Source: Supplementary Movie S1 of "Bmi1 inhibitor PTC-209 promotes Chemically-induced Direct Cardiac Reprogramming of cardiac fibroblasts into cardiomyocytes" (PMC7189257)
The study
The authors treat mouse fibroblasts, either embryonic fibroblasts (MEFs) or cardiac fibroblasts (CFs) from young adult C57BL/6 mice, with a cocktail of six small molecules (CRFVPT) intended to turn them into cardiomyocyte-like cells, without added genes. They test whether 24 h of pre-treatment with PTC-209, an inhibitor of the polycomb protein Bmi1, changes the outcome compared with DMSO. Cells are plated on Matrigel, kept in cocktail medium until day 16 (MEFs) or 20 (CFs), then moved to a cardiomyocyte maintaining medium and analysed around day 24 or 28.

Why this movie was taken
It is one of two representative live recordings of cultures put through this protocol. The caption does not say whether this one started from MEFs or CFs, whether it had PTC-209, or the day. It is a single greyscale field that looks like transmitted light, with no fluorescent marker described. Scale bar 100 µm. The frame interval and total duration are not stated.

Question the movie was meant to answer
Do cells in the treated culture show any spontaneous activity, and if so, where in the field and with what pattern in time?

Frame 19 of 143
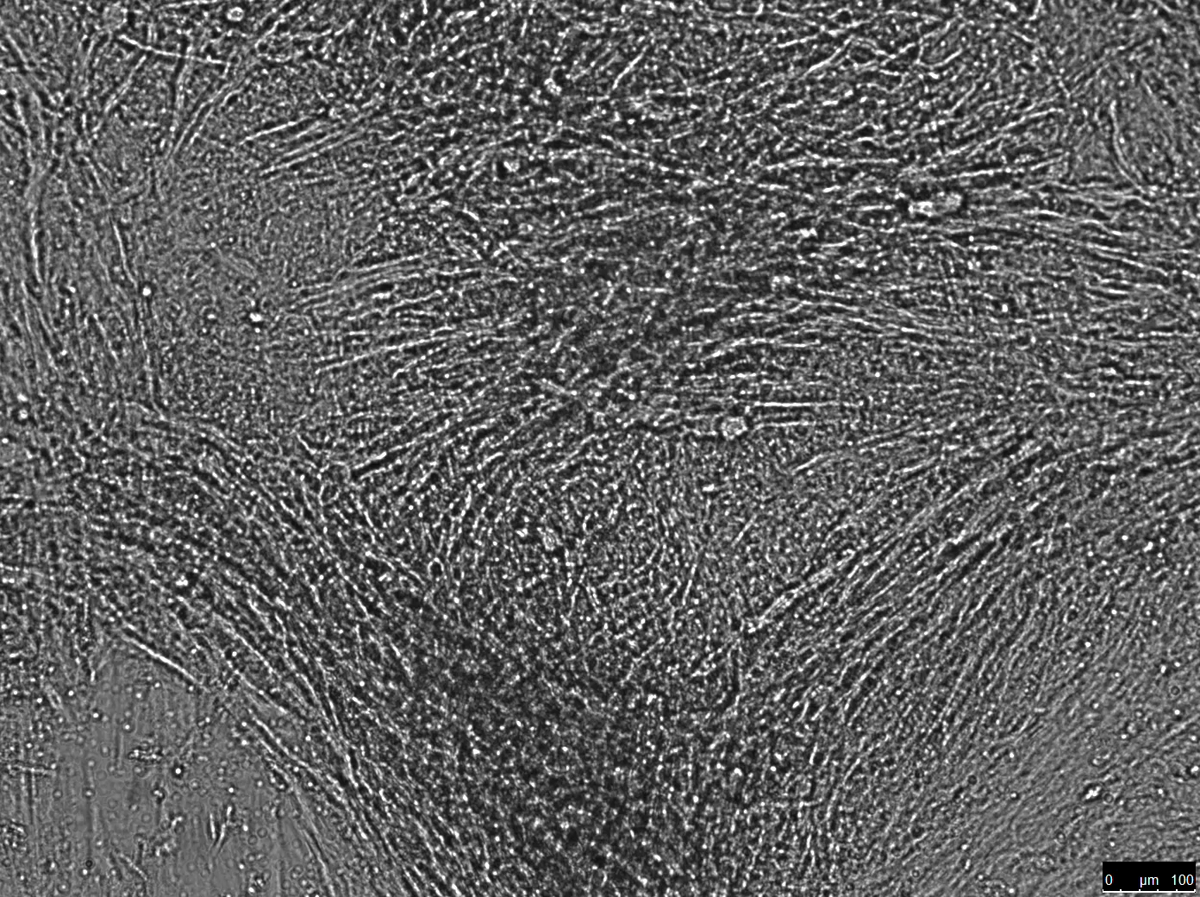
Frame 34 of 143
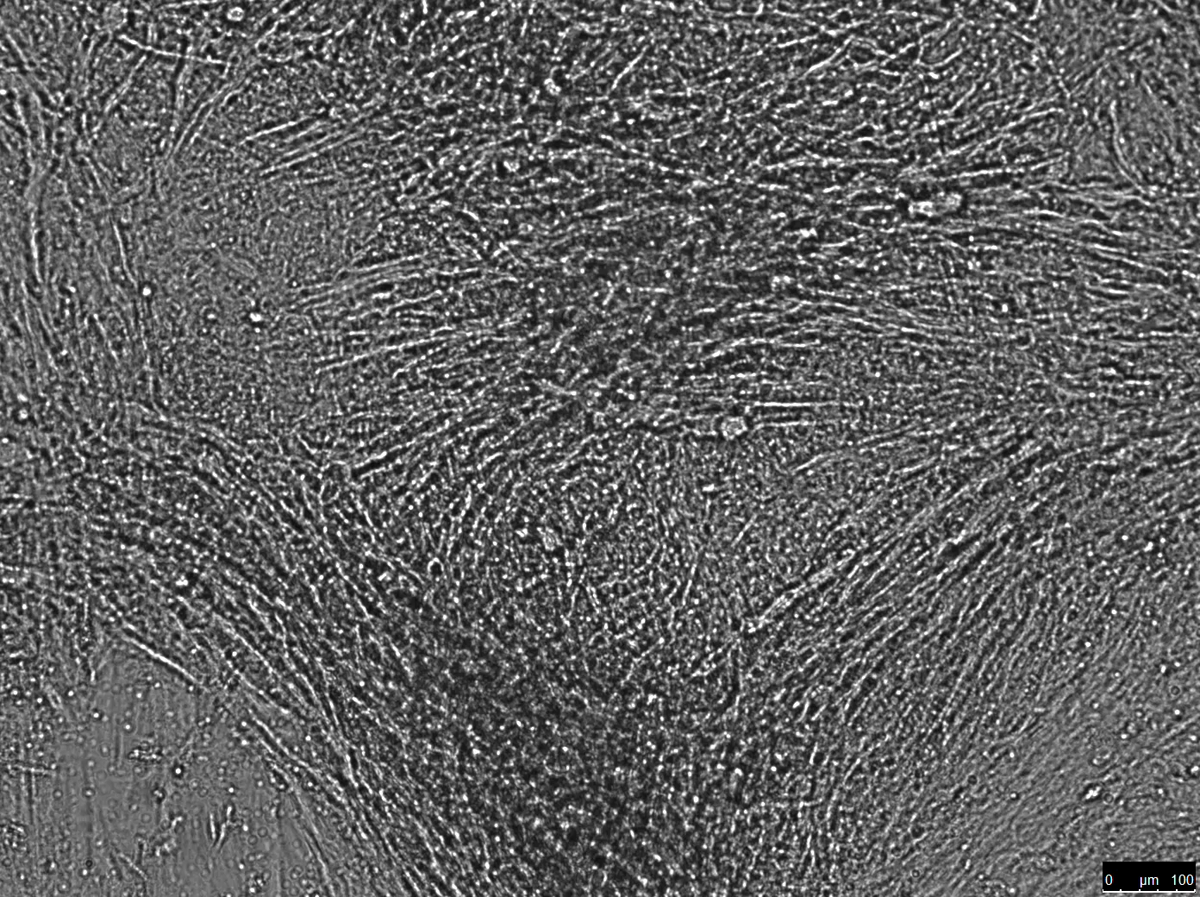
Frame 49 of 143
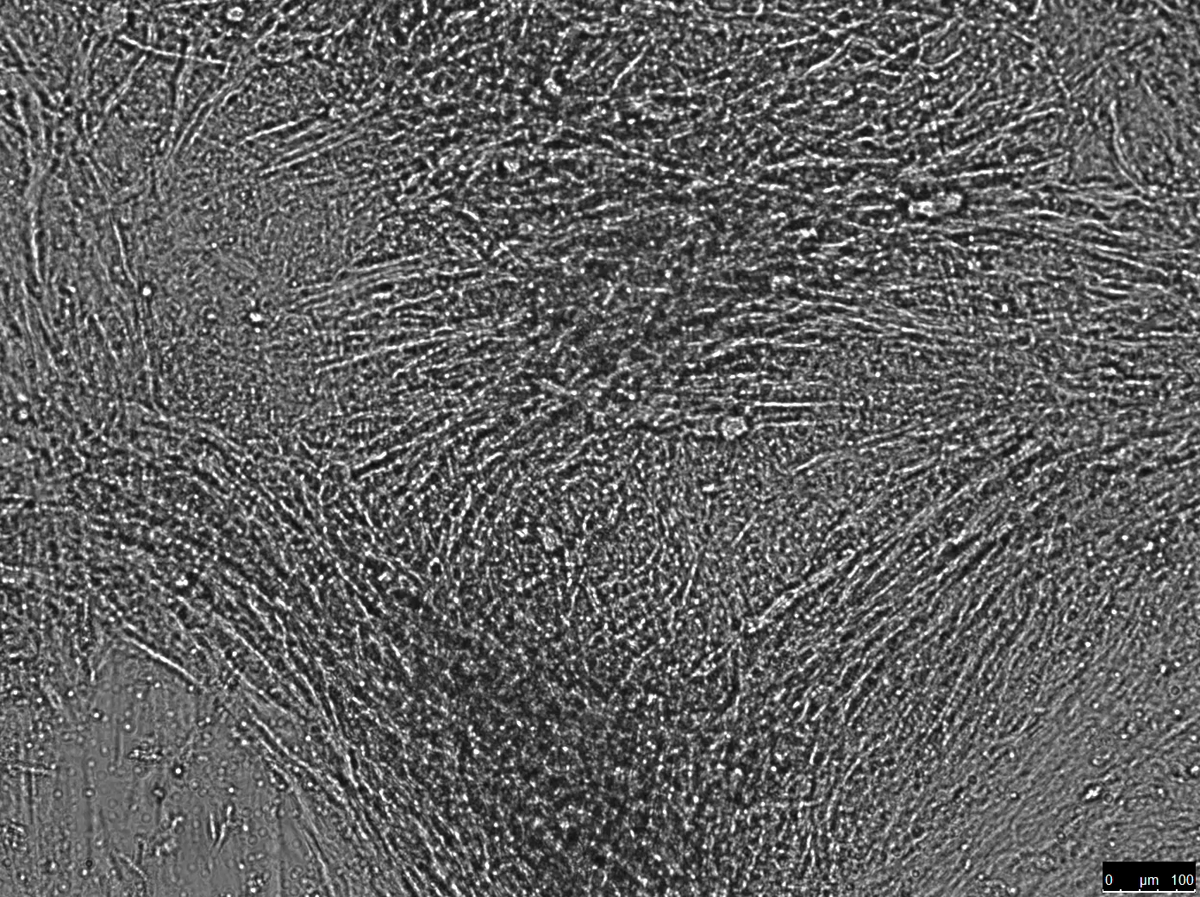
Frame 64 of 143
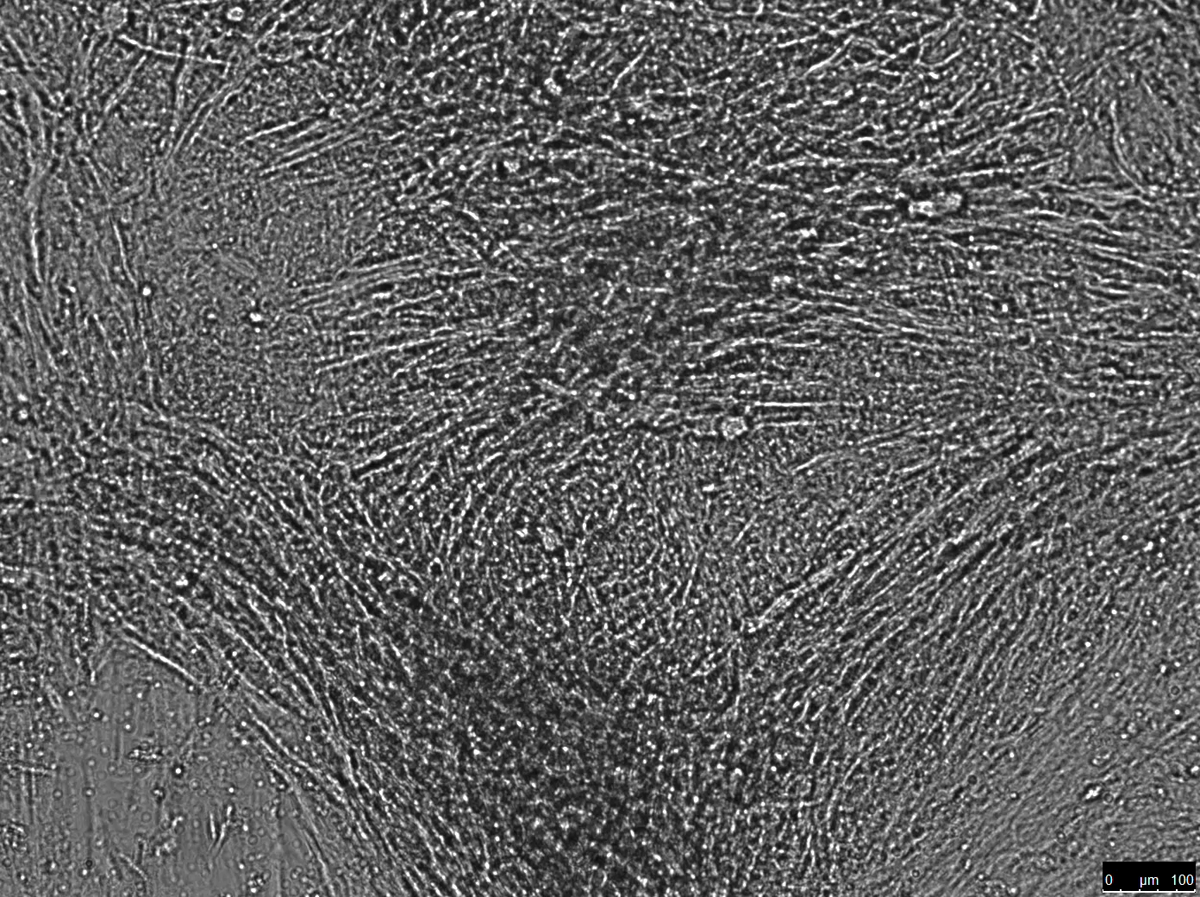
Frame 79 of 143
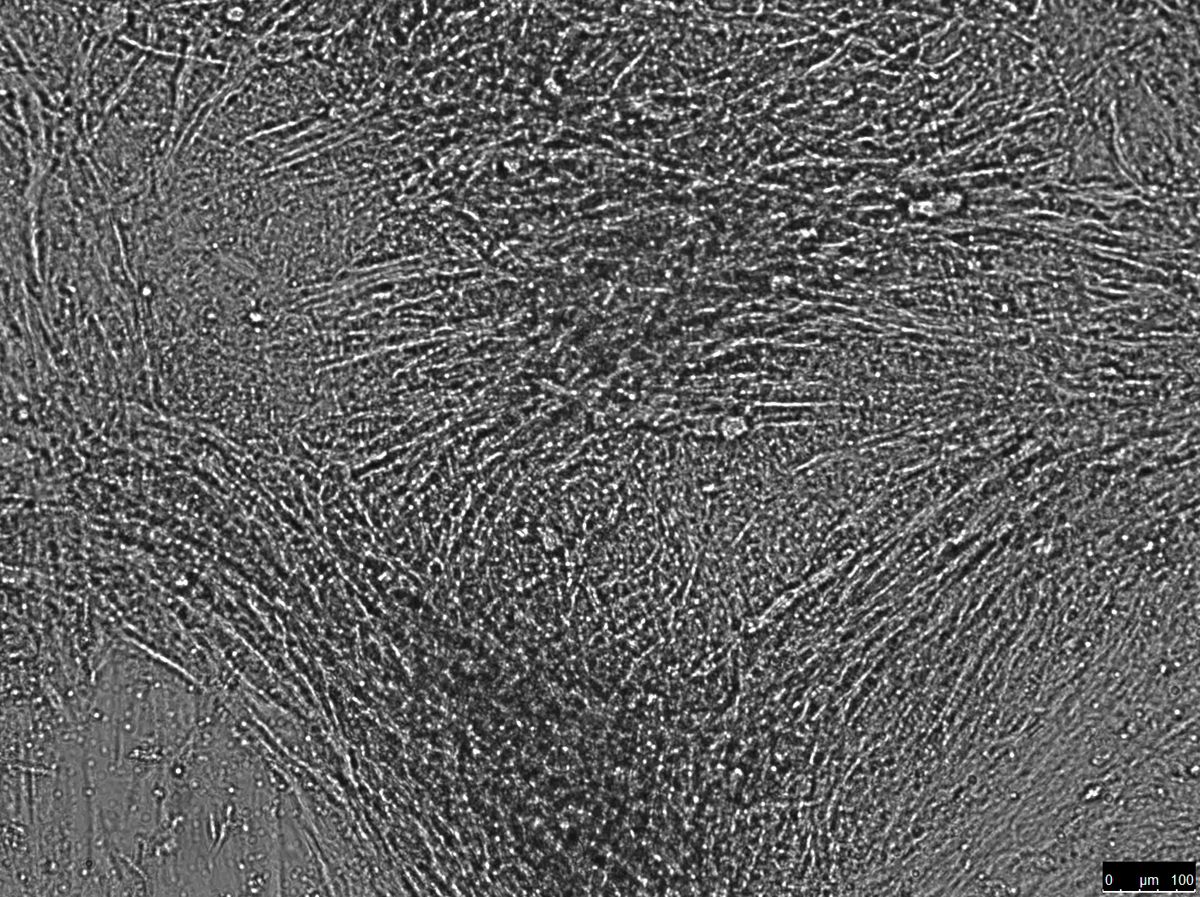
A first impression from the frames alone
The upper-central bundle slows, nearly stops, then restarts in a faster mode. Clear twitches logged in the notes fall at 10, 16, 22, 29, 35, 43, 51, 58, 66, 73, 81 (small), 92, 97, 102, 106, 111, 116, 121, 125, 129, 134 and 140. Intervals lengthen from about 6 to 7-8 frames. A weak beat follows, then an 11-frame gap, then intervals of 4-5 frames, and the last is 6. This looks like a switch between two states more than random drift. In known cardiac tissue, a slowing pacemaker can give way to another focus, and a change in calcium load can shift automaticity. Which applies here is a guess. A missed beat near frame 86 could explain the gap but not the later faster rate.

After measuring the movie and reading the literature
Beating patch speeds up without stopping first
One of several beating patches in a dish of reprogrammed heart-like cells speeds up from about one beat every 7-8 frames to one every 5, but it never paused: the supposed gap hides a small beat that was missed by eye, and the change cannot be told from ordinary drifting of the rhythm.

The two claims that made this finding striking do not hold. There is no near-stop, and a switch between two states is not shown. What remains is one bundle, in one movie, that beats faster in the second part.

Tracking recovers 22 of the 22 twitches the first reader logged, each with both ends of the bundle moving inward by up to about a micrometre. It also finds two more, at frames 4 and 87. The beat at 87 is about one seventh of full size, but both ends move the right way, 6 to 7.5 standard deviations above quiet frames. It was below my automatic peak threshold, which is why it was easy to miss. It splits the 11-frame gap into intervals of 6 and 5.

The intervals lengthen from 6 to about 8 frames and then shorten to about 5 from frame 87 on. Shuffling the intervals makes this look very unlikely to be chance, but heart-cell intervals are not independent. Surrogates that wander like a random walk produce as clean a step in 44% of runs, and a curve or two steps fit better than one. Slow wandering is therefore enough.

The same cells seem to contract throughout: early and late motion patterns correlate at 0.999, although beats 106 and 121 match less well. Since a twitch lasts about one frame, where it is triggered cannot be seen. Brief twitches also explain part of the weak beats, but later beats are smaller overall, so true weakening stays open.

A playback change is unlikely, because a lower-left focus keeps a period of 6.7 and then 6.45 frames. This control rests on one focus. Two others that seemed to slow may only have missed beats, and the right-hand and top-left foci shorten somewhat themselves, the latter at a different time.

A neighbouring focus on the left contracts five times, up to frame 44, then falls silent. That is about 40 frames before the speed-up, and I draw no link.

The paper presents the movie as a beating area and counts clusters; none of its four figures nor Fig S1 shows rhythm. Rate instability, several foci, and bursts between pauses are known in primary cultures; the nearest paper I opened is PMC4452796, with PMC9541716. The cause is untested. Repeated transitions, a known faster frame rate and calcium or voltage imaging would be needed, and movie S2 was not available.

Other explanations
1. True pause and restart in a second mode: pause contradicted by beat 87; <3%. Two stable rates without a pause is the novel case, about 7%.
2. Another focus drives the same cells after 81: pattern 0.999 argues against a new contracting patch, but trigger site cannot be seen when a twitch lasts one frame. Two late beats, 106 and 121, have lower pattern match (0.91, 0.83), unexplained. About 8%.
3. Loss of a neighbour: a focus just to the left pulls on the bundle at 6, 16, 24-25, 34 and 44 (5 of 5 events before 45, none after, to 142). The slow phase starts about then; the speed-up comes about 40 frames later. One coincidence; about 4%.
4. Frame-interval change or field-wide warming/light effect: against, one steady focus (lower left). I earlier counted two slowing foci as extra evidence; I withdraw that, because their long intervals (16-20 frames) are near twice their usual 10-11 and may be missed beats (automatic clustering in a check marks extra peaks at 86, 122 and 133 for one of them). For the rival: the right-hand focus also speeds up (13.0 to 9.5, p=0.06) and the top-left one slightly (7.4 to 6.7, p=0.004, change near frame 49-54, not 81). About 4%.
5. Hidden beats before 81: the right end shows none in the 70 quiet frames of the whole movie (maximum 0.055 at frame 6, during the neighbour's pull, vs 0.09 at 87). A twitch shorter than a frame could still fall between samples; about 2%.

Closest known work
Nearest opened: PMC4452796 (opened, passages): neonatal rat cardiomyocyte monolayers filmed by video, with interbeat variability, several activation sites and 'occasional pauses between bursts of faster beats'. Same: rate instability seen by video in a culture with several foci. Differs: primary cells on PDMS, and here there is no pause.
PMC9541716 (opened, passages): murine ventricular cultures, long-range beat-rate variability and abrupt shifts of origin. Differs: electrical mapping of monolayers; here no shift of the contracting site is seen.
PMC8178324 (opened, passages): mouse primary and human ES-derived clusters; variable intervals, and joined clusters take a longer shared interval. Relevant to the left neighbour only.
PMC6773847 (opened, no passage matched my words). PMC7641277 and PMC6403385: openings only, not opened.
Left as new: only that one such rate shift is seen in a chemically reprogrammed culture. None of my 9 searches returned a paper reporting this in such cells.

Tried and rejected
Against my own reading: the 'two slowing foci' control is withdrawn (possible missed beats); the right-hand and top-left foci also shorten; the lower-left patch at (14,9) shows extra peaks at 106-123 in an automatic search (mean falls to 4.83), though the adjacent patch (15,9) does not (6-7 throughout, one missed beat near 70) and both keep the same spectral period; patches (12,9), (13,10), (14,8) and (15,10) mix foci and are not usable. The lower-left list behind p=0.43 in a check was hand-edited. Amplitude does not follow the preceding interval (Spearman 0.20, p=0.35). Repeated frames and a new contracting site were looked for and not found. Reverse deflections of the left end at 6, 25, 34 and 44 are the neighbour's pull, not relaxation.

